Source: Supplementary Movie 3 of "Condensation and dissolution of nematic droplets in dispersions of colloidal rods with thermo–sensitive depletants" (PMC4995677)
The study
The authors use filamentous M13K07 bacteriophages (about 1.2 µm long, 6.6 nm wide) as model colloidal rods. They mix them in buffer with pnipam microgel particles, which create an attraction between the rods that can be tuned by temperature, and study by microscopy how droplets of rods form and dissolve.

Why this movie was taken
It is part of the single-rod tracking. About 1 in 1000 viruses is labelled with DyLight 550 and appears bright on a dark background; the unlabelled viruses and the microgel are not labelled. This movie is of viruses within a spherical droplet; a companion movie is of viruses within a spindle-shaped droplet (tactoid). Single-channel widefield epifluorescence, 100x oil objective, 20 ms exposure, 4x binning. Field 25.8 x 25.8 µm (about 0.26 µm per pixel), duration 10 s. The file has 5000 frames but only about 500 distinct ones, so many are repeats. The temperature is not stated for this movie, and no droplet outline, clock or scale bar is mentioned.

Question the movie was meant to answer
How do individual rods move and turn inside a spherical droplet, and do they have any preferred direction?

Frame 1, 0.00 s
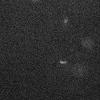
M13K07 phages are stiff protein filaments wrapped around a DNA genome, about 1.2 µm long and 6.6 nm wide, with no motor. Thermal collisions alone move and turn them. The pnipam microgel particles act as depletants: they gain free volume when rods sit close together, which pulls the rods into dense droplets, and temperature tunes this pull by changing the microgel's size. In crowded rod suspensions generally, parallel packing can win over free rotation, giving nematic order in which rods slide more easily along their length than sideways. The experiment follows sparse DyLight 550-labelled phages to ask whether rods in a spherical droplet share such a direction or tumble freely.

At this moment, one phage lies nearly in the focal plane, seen as a short, sharp streak whose apparent length, nearly 2 µm, is probably the rod plus optical blur. A second, about 11 µm away, appears as a compact spot, probably because it is tilted toward the optical axis. Fainter hazes are probably labelled phages above or below focus, so the rods occupy a three-dimensional volume. The roughly thousandfold more numerous unlabelled phages, the microgel and the droplet boundary are unseen. One clearly resolved axis cannot establish or exclude alignment, and motion needs later frames.

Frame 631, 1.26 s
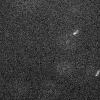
The phages are tumbling, with no shared direction holding them. The phage that lay in focus at the start swung by roughly 60° within 0.21 s while its centre barely moved, then left focus. At 0.28 s it and a rod near the right edge were sharp together, with axes about 55° apart. Near 1.05 s, two other sharp streaks appeared with different axes, and by 1.26 s both show new orientations, assuming they are the same two rods. One also shifted about 2.2 µm. A nematic would let rods slide but keep them near one axis.

Such turning does not mean that neighbours are sparse, since rods crowded in an isotropic phase also visit every axis, only more slowly. The sharp rods here step about three times farther along their length than across it (about 0.6 against 0.2 µm between closely spaced frames), whereas a free rod should step only about 1.4 times farther. Neighbouring rods and microgel therefore probably block sideways motion.

The upper spot blurred, then sharpened to a point at 0.42 s, supporting the earlier guess of a tilted rod and showing motion in depth. Each path between sightings remains uncertain.

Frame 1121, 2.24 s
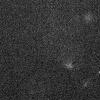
The phages keep tumbling through all three dimensions, which strengthens the case that nothing in this region holds them to a shared axis. The upper rod, if its sightings are one phage, lay oblique in the focal plane, blurred, became a compact point by 1.59 s (probably nearly end-on), then lay flat again at 1.75 s and swung roughly 55° by 1.92 s. The phage at the right edge alternated between steep and nearly level axes while staying within about 1.5 µm. Mere wobble about a nematic director would not produce this.

A third phage came into focus as a compact spot at 1.75 s and moved about 2 µm by 2.08 s. It lengthened into a short steep streak near 2.00 s, so it is a rod usually tilted steeply toward the optical axis rather than a fragment. By 2.24 s most labelled rods are defocused.

This is how rods move in an isotropic phase, which may still be crowded: turning through every axis rules out strong alignment, not close neighbours. With the boundary unseen, these rods could also lie in dilute surroundings.

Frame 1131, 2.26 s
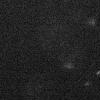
The phages change their apparent axis between successive exposures, so nothing locks them to one direction. The lower-right rod sharpened from a faint oblique smear into a streak about 1.5 µm long, then shrank to a compact, poorly focused patch, while its centre shifted only about 0.6 µm. It probably tipped out of the focal plane, though a small change in depth could contribute. About 5 µm away, the rod at the edge went from nearly level to oblique, so the two did not turn together; that rod is partly cut off, making its axis uncertain.

Absolute rates need care. In the companion tactoid movie, read on the same 10 s clock, rods would slide along their length at roughly 8 µm²/s, about three times what theory allows an isolated rod of this length in water. The stated duration therefore probably understates the elapsed time, so hindrance is better judged by comparing sliding with turning than by comparing a step with a free rod's.

The central labelled phage stayed put as a diffuse patch, with no readable axis. The upper haze shifted about 1.5 µm, a large step for one rod; its blurred centre, or a second phage, may explain this.

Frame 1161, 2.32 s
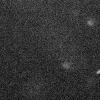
Thermal motion keeps shuffling the phages in position and depth. Over these 60 ms of label time the central and upper phages moved only about 0.6 and 0.5 µm; both stay diffuse, so these are rough values that cannot separate free from crowded motion. The lower-right phage faded to a faint haze within 20 ms and was lost by 2.30 s, probably because it drifted out of focus, which takes only a few tenths of a micrometre.

The edge phage went from oblique to nearly level, looked hooked at 2.30 s, and was oblique again by 2.32 s, close to its starting axis. The hook may be thermal bending, since wild-type filamentous phage has a persistence length of about 2.4 µm [PMC4927585], roughly twice the length of this rod; rotation during the exposure could mimic it. Such a return is compatible with random turning, but equally with wobble about an axis, so this interval adds no evidence against alignment.

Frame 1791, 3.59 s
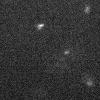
The phages still reorient widely as they travel, which favours an isotropic surrounding over nematic alignment. The central phage, if it is one rod throughout, lay oblique, then nearly level at 3.17 s, then steep at 3.38 s, and by 3.59 s has turned to a shallow axis, about 80° from the last. Its net shift over 1.27 s is about 3.5 µm, but two intermediate steps of about 3 µm are long for one rod, so phages may have been exchanged. Near 3.1 s three rods are compact or streaked at once with different axes, a comparison that needs no tracking.

The sharp rods step about twice as far along their length as across it (0.55 against 0.27 µm between closely spaced frames), a milder sign of side-on crowding than at the start.

The upper-left phage rose or sank into focus from a haze and now shows a shallow streak with a dim patch beneath, perhaps rotation during the exposure, a bend or a second rod. Its axis resembles the central one's, but the upper-right phage is steep, and the central axis was different 0.21 s earlier, so this match is probably chance.

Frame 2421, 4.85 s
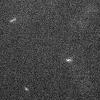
The phages point in many directions at once, the clearest evidence so far that no shared axis holds them. At 3.80 s four rods are sharp together: one nearly level, one steep and two tilted in opposite senses. This comparison needs no tracking, so mistaken identities cannot explain it. At 4.01 s two upper phages lie only about 1.8 µm apart, yet their axes differ by roughly 60–70°. Nematic order would normally align such near neighbours, even where the director curves within a droplet. The pair makes a second rod the likeliest explanation of the dim patch at 3.59 s.

The right-hand phage swings from steep through oblique to level by 4.22 s while its net shift is only about 0.4 µm, so its neighbours do not hold its axis for long. Sharp rods nevertheless step nearly three times farther along their length than across it, which points to neighbours that hinder sideways motion and give way over several steps. A level rod next appears about 2.3 µm away along that axis; this could be sliding or a different phage. The three rods now in focus still differ, supporting an isotropic environment, though droplet membership remains unverified.

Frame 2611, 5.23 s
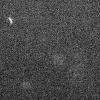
One well-focused phage shows both sides of crowded, isotropic motion: it slides freely along its length, holds its axis for a while, then turns away. For about 0.3 s the upper-left phage rocks between roughly 30° one way and 15° the other about level, and shuttles back and forth over nearly 2 µm along that axis while straying only about 1 µm across it. That alone could pass for wobble and sliding along a director. Within the next 60 ms it turns steadily by roughly 90°, past vertical, so nothing holds it firmly. Its net shift is only about 0.7 µm, because the slides reverse. Its sharp curve at 5.23 s could be thermal bending or rotation during the exposure.

The central phage moves about 2.7 µm while spreading into haze, so it is leaving the focal plane. The lower phage reverses its tilt, shrinks to a spot (probably near end-on), then defocuses within 60 ms. If end-on, it may have slid along its length in depth, the direction of least drag.

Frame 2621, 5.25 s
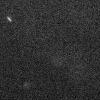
The upper-left phage takes another step that runs largely along its own length. Between these exposures it goes from a curved shape to a straight streak about 1.5 µm long, turning roughly 15–25° end to end, while its centre moves about 0.55 µm nearly parallel to its new axis. An isolated rod meets roughly half the drag along its length, and neighbours that block sideways motion would add to this preference; a single step cannot separate them, and it cannot show a preferred direction in the droplet.

The rapid straightening weakens my earlier case for bending at 5.23 s: in water, bends of a filament this stiff should relax in about a millisecond and mostly average out within a 20 ms exposure. Rotation and sliding during exposure more probably drew the curve, unless crowding slows relaxation.

The central and lower phages stay defocused near their earlier positions, with no readable axes.

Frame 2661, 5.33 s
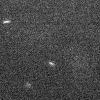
Thermal motion now shows clear sliding along a phage's own length, which light crowding would favour. The upper-left phage turns gradually by about 60°, from steep through level to slightly tilted the other way. It slides about 1 µm one way, then about 1.5 µm back, nearly parallel to its changing axis. Over the last half second the sharp rods have stepped more than three times farther along their length than across it (0.50 against 0.14 µm between closely spaced frames). Lower drag along a free rod gives only about 1.4 times, so surrounding rods probably block sideways motion. Because the axis itself turns, the phage is not following one fixed director. The reversal also argues against steady flow.

The central phage sharpens by 5.28 s, about 1.5 µm from the earlier haze, so it may be another rod. It then shifts only about 0.2 to 0.3 µm and stays within roughly 20–30° of one axis for 50 ms. At 5.33 s the two axes differ by about 40°.

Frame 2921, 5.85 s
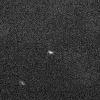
The central phage's axis sweeps through every direction while it slides, as expected of a rod that its neighbours hinder but do not align. Sharp in each sighting and probably one rod, it tilts further, passes through steep, tilts the opposite way, steepens again, then swings back through level by 5.85 s. A fixed nematic director would not allow this. Its steps of about 0.3 to 1.0 µm per 0.09 s run mostly near its changing axis: between closely spaced frames, sharp rods here move about 0.37 µm along their length against 0.16 µm across it. Turning through all axes does not weaken the case for crowding, because rods in a crowded isotropic phase also reorient, by sliding out from between one set of neighbours into another.

It travels about 3 µm in a nearly constant direction, but the lower haze moves one way and then back, and the upper-left phage defocuses almost in place, so shared flow is unlikely.

The lower phage, if it is the same rod, sharpens by 5.77 s nearly parallel to the central one, 8 µm away. By 5.85 s both axes have turned, by roughly 70–85° and 45°, so that match was probably chance.

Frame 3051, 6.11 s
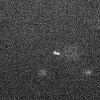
The central phage again turns widely and makes its largest steps along its own length. It shrinks to a compact spot at 5.90–5.94 s, probably near end-on, while its centre barely moves. By 5.98 s it lies steep in the focal plane about 1.1 µm away, then steps about 1.3 µm nearly parallel to its oblique axis at 6.03 s. Lower lengthwise drag, and neighbours that hinder sideways motion, both favour such steps. It then swings from steep through level to a slight opposite tilt, about 105° in 0.13 s. Its end axis nearly matches that at 5.85 s, but the directions crossed in between rule out a fixed director. The opposite curves at 6.07 and 6.11 s are probably motion during the exposure, though bending is possible.

The lower phage reverses its tilt, shrinks to a spot, then blurs. The later hazes lie up to 6 µm from its start, far beyond any step seen for one rod, so they are probably other phages. Another phage nears focus to the right with a net shift under 1 µm, making uniform flow unlikely.

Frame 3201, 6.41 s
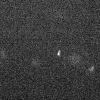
The central phage first lingers and rocks, then tumbles away, as if its neighbours pen it in briefly and then let it out. For 0.2 s it stays within roughly 30° either side of level, and its net shift is only about 0.5 µm. Its steps are about four times longer along its axis than across it (0.45 against 0.11 µm between closely spaced frames), the tightest sideways confinement so far. That alone could pass for wobble about a director, or for crowding that blocks sideways motion. It then blurs at 6.36 s after a shift of about 1.3 µm, probably tipping or moving in depth, and by 6.41 s is sharp and steep, assuming it is the same rod. A turn of roughly 80° within 0.1 s shows that nothing held it permanently. The slow spell could also be chance.

The lower-right phage sharpens to an oblique axis within roughly 20° of the central one, about 9 µm away; one such match is weak evidence for alignment. The lower-left haze jumps about 1.7 µm as the central phage moves the opposite way. It may be another phage, but nothing suggests shared drift.

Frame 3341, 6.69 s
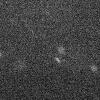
The central phage again turns through a wide range of axes, and no fixed direction confines it. If it is one rod, it starts steep, blurs into a hook at 6.46 s, lies slightly tilted at 6.51 s, then passes level and rocks to a steep opposite tilt by 6.69 s, a net turn of about 70° in 0.18 s. During that turn its steps are only about 0.3 to 0.5 µm, and over the interval sharp rods step about 2.5 times farther along their length than across it, which fits neighbours that hinder sideways motion.

The lower-right phage apparently rotates the opposite way, through steep by 6.51 s, when the two axes lie almost at right angles. It stays in focus and keeps swinging: oblique at 6.53 s, steep by 6.57 s, tilted the other way by 6.64 s, then blurred by 6.69 s. Two rods about 9 µm apart thus turn independently.

Two defocused hazes end about 4 µm away on the same side. Depth-dependent flow is possible, but one partly reversed on the way and the focused rods did not follow, so exchanged identities are likelier.

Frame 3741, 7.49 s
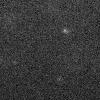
The phages still turn and spread with no lasting shared axis. The central phage swings from oblique through steep to the opposite tilt, lies level by 6.96 s, then blurs away with no readable axis. At 6.83 s it and the phage cut off at the left edge tilt in opposite senses, about 55° apart. By 6.96 s both, and a dim rod at the right, lie within roughly 30° of level; the earlier mismatch makes lasting alignment unlikely. Another phage appears near the left at 6.91 s, compact and then swinging through oblique axes by 7.00 s.

Sharp rods step nearly three times farther along their length than across it (0.50 against 0.18 µm between closely spaced frames). If the central and upper phages are each one rod, they travel about 5 µm in nearly opposite directions, opening their gap from 2.5 to 12 µm. Uniform flow cannot do that; chance, exchanged identities or shear between depths remain possible. The upper phage sharpens, blurs and sharpens again, probably moving in depth.

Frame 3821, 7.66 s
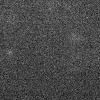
Labelled phages are diffusing out of the focal plane, so this interval informs about travel but not about alignment. The upper-right phage, compact and slightly oblique at first, blurs within 30 ms and then spreads into an ever wider, dimmer haze with no readable axis. It need drift only a few tenths of a micrometre in depth to lose its sharpness. The lower phage fades out by 7.55 s.

The upper-right haze moves about 3 µm in 0.17 s. Five successive steps keep nearly one heading before a small reversal, which argues against firm caging but raises the possibility of local drift. The left-hand phage sharpens to a spot at 7.52 s (probably near end-on), disappears, then a spot returns. If it is the same rod, it moves about 2.8 µm in nearly the opposite direction. Uniform flow cannot explain both; shear between depths, a blurred centre, exchanged identities or chance could.

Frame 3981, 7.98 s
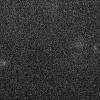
Thermal motion carries phages through the focal plane, and the defocused right-hand phage now wanders rather than drifts. Its haze shifts about 1.7 µm more by 7.76 s, then hovers and reverses within roughly 1 µm, so the nearly constant heading at 7.66 s was more likely chance than local flow.

The left-hand phage sharpens at 7.71 s, steepens through oblique, and by 7.79 s is a steep streak. Seen in closely spaced frames, it is probably the same rod throughout, moving about 3.5 µm by 7.82 s, when it is the dimmer of two spots. Most of that path runs roughly along its steepened axis, so it slides a long way lengthwise before fading. The brighter spot at the field edge is another phage; compact and probably near end-on, it becomes nearly level within 50 ms while its visible part hardly shifts.

A phage entering at the opposite edge is steep and oblique, then shortens and dims, probably tipping or leaving focus. These brief sightings fit tumbling with lengthwise sliding but add little about alignment.

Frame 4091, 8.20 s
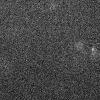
The right-edge phage comes back into focus and pivots while travelling little, so it turns through depth even though its spread is small. It sharpens to a bright compact spot by 8.05–8.09 s, probably tilted steeply toward the optical axis. By 8.12 s a dim tail reaches obliquely from the spot, and at 8.20 s the tail lies on the other side of vertical, a swing of roughly 50°. The bright part may be one end in focus with the rest slanting out of it, though a second phage nearby could also supply the tail.

Its net shift is only about 0.8 µm, and the neighbouring haze moves about 0.5 µm, while the left phage moves about 1.7 µm by 8.12 s as it defocuses. A rod seen nearly end-on hides its lengthwise sliding in depth and shows only its slower sideways motion, so a small shift in the image is expected here; drag from microgel and unlabelled rods, or chance, could add to it. With only one partial axis readable, this interval adds nothing firm about alignment.

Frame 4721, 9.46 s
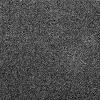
The phages keep tumbling until none is left in focus. A second phage crosses focus between 8.57 and 8.73 s on the far side from the right-hand one, travelling about 3 µm as a compact spot that briefly lengthens. At 9.04 s the right-hand phage is a sharp, steeply oblique streak about 1.7 µm long, while a dimmer phage roughly 15 µm away tilts the opposite way. Their axes differ by about 75°, so no single direction spans the region, although a director can curve over such a distance inside a droplet and the dim axis is rough.

If it is one rod, the right-hand phage shifts about 1.5 µm net in the 0.63 s from 8.41 s. It is nearly a point at 8.83 s, probably near end-on, before lying flat, so its rotation is not blocked. The two phages near the right edge at 8.20 s may have been exchanged by 8.41 s.

By 9.25 s both phages have lost their sharp outlines, and by 9.46 s only faint haze remains. They probably diffused in depth. Bleaching adds to the loss: the best-focused phages now stand out from the noise about a third less than in the first second.

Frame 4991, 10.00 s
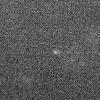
Thermal motion brings a labelled phage back into the focal plane, so diffusion in depth explains much of why the rods vanished by 9.46 s, although fading dye also makes each one harder to see. A faint haze near the centre gives way to a compact spot from 9.83 s, brightest near 9.91 s and probably near end-on. At 9.96 s it lengthens into a short oblique streak, which shows it is a rod rather than a fragment, and by 10.00 s it is dimmer and broader, so it is probably tipping or leaving focus again. If it is one rod, it moves about 1 to 1.6 µm one way and then back, and the reversal argues against steady flow.

The right-hand haze shifts only about 1.2 µm in 0.54 s, but its centre is poorly defined.

Across the movie, the large turns and mismatched axes favour isotropic tumbling over a shared direction. Sharp phages move mostly along their own length and lose their axis only gradually, so they are probably crowded by neighbours rather than free. Droplet membership remains unverified.

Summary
M13K07 phages have no motor, so thermal collisions alone move and turn them. The pnipam microgel can pull rods together by depletion, and dense packing can then align them in a nematic. Here the labelled phages tumble isotropically but are probably crowded. At the start, one swung about 60° within 0.21 s while barely moving. Between 1.3 and 2.3 s, streaks shortened to spots and lengthened again, probably as rods tipped through depth. At 3.80 s four sharp rods pointed in clearly different directions. From 4.9 to 7.0 s the best-followed phages slid back and forth along their own length, held an axis for a while (4.9–5.2, 6.1–6.3 s), then swung away from it. After 7.5 s most labelled phages blurred, by diffusion in depth with some bleaching. None was in focus by 9.46 s, yet one returned at 9.83–10.00 s. Opposing and reversing paths make uniform flow unlikely.

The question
The movie answers it fairly well for direction. I found no preferred one. Pairs of rods sharp in the same frame differ on average by 45°, the value for random axes (193 pairs), and by 46° when less than 6 µm apart. In-plane order is about 0.12, no more than so few independent rods give by chance; the same measure gives 0.91 in the companion tactoid, where near neighbours differ by about 12°. Rods also spread equally in both directions across the field. Each rod, however, prefers its own axis: between closely spaced frames it steps about 0.53 µm along its length and 0.17 µm across it, about 3 to 1, against 1.4 to 1 expected for a free rod. It slides much farther than a free rod would before its axis changes. This favours a crowded isotropic phase over either a nematic or nearly free rods. No droplet outline is visible, so I cannot confirm that these rods were inside one.

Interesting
1. The droplet may be dense yet unaligned. In-focus labelled rods are only up to about four times sparser per area here than in the nematic tactoid, so their low number does not mean a dilute phase; by the same count the tactoid would be too dilute to be nematic, so the working label fraction is probably below 1 in 1000. In the companion cooling movie, round droplets appear first and spindle-shaped ones later, which would fit an isotropic stage before the nematic. Moderate confidence; polarized imaging of the tracked droplet would test it.

2. The stated 10 s probably understates the elapsed time. On that clock, tactoid rods would slide at about 8 µm²/s, roughly three times what a free rod can do in water. If each file frame were a separate 20 ms exposure, the true time would be about ten times longer and the rods here would slide at roughly 0.6–0.7 µm²/s and turn far more slowly than free rods, as in other crowded rod suspensions, where neighbours hinder rotation [PMC11912536]. High confidence that the clock is too fast, low in the factor; camera time stamps would settle it.

3. Some phages look curved or hooked (2.30, 5.23, 6.07–6.11, 6.46 s). This could be thermal bending of a filament with a persistence length near 2.4 µm [PMC4927585], but motion during the exposure is likelier. Low confidence in bending; exposures of about 1 ms or less would tell.

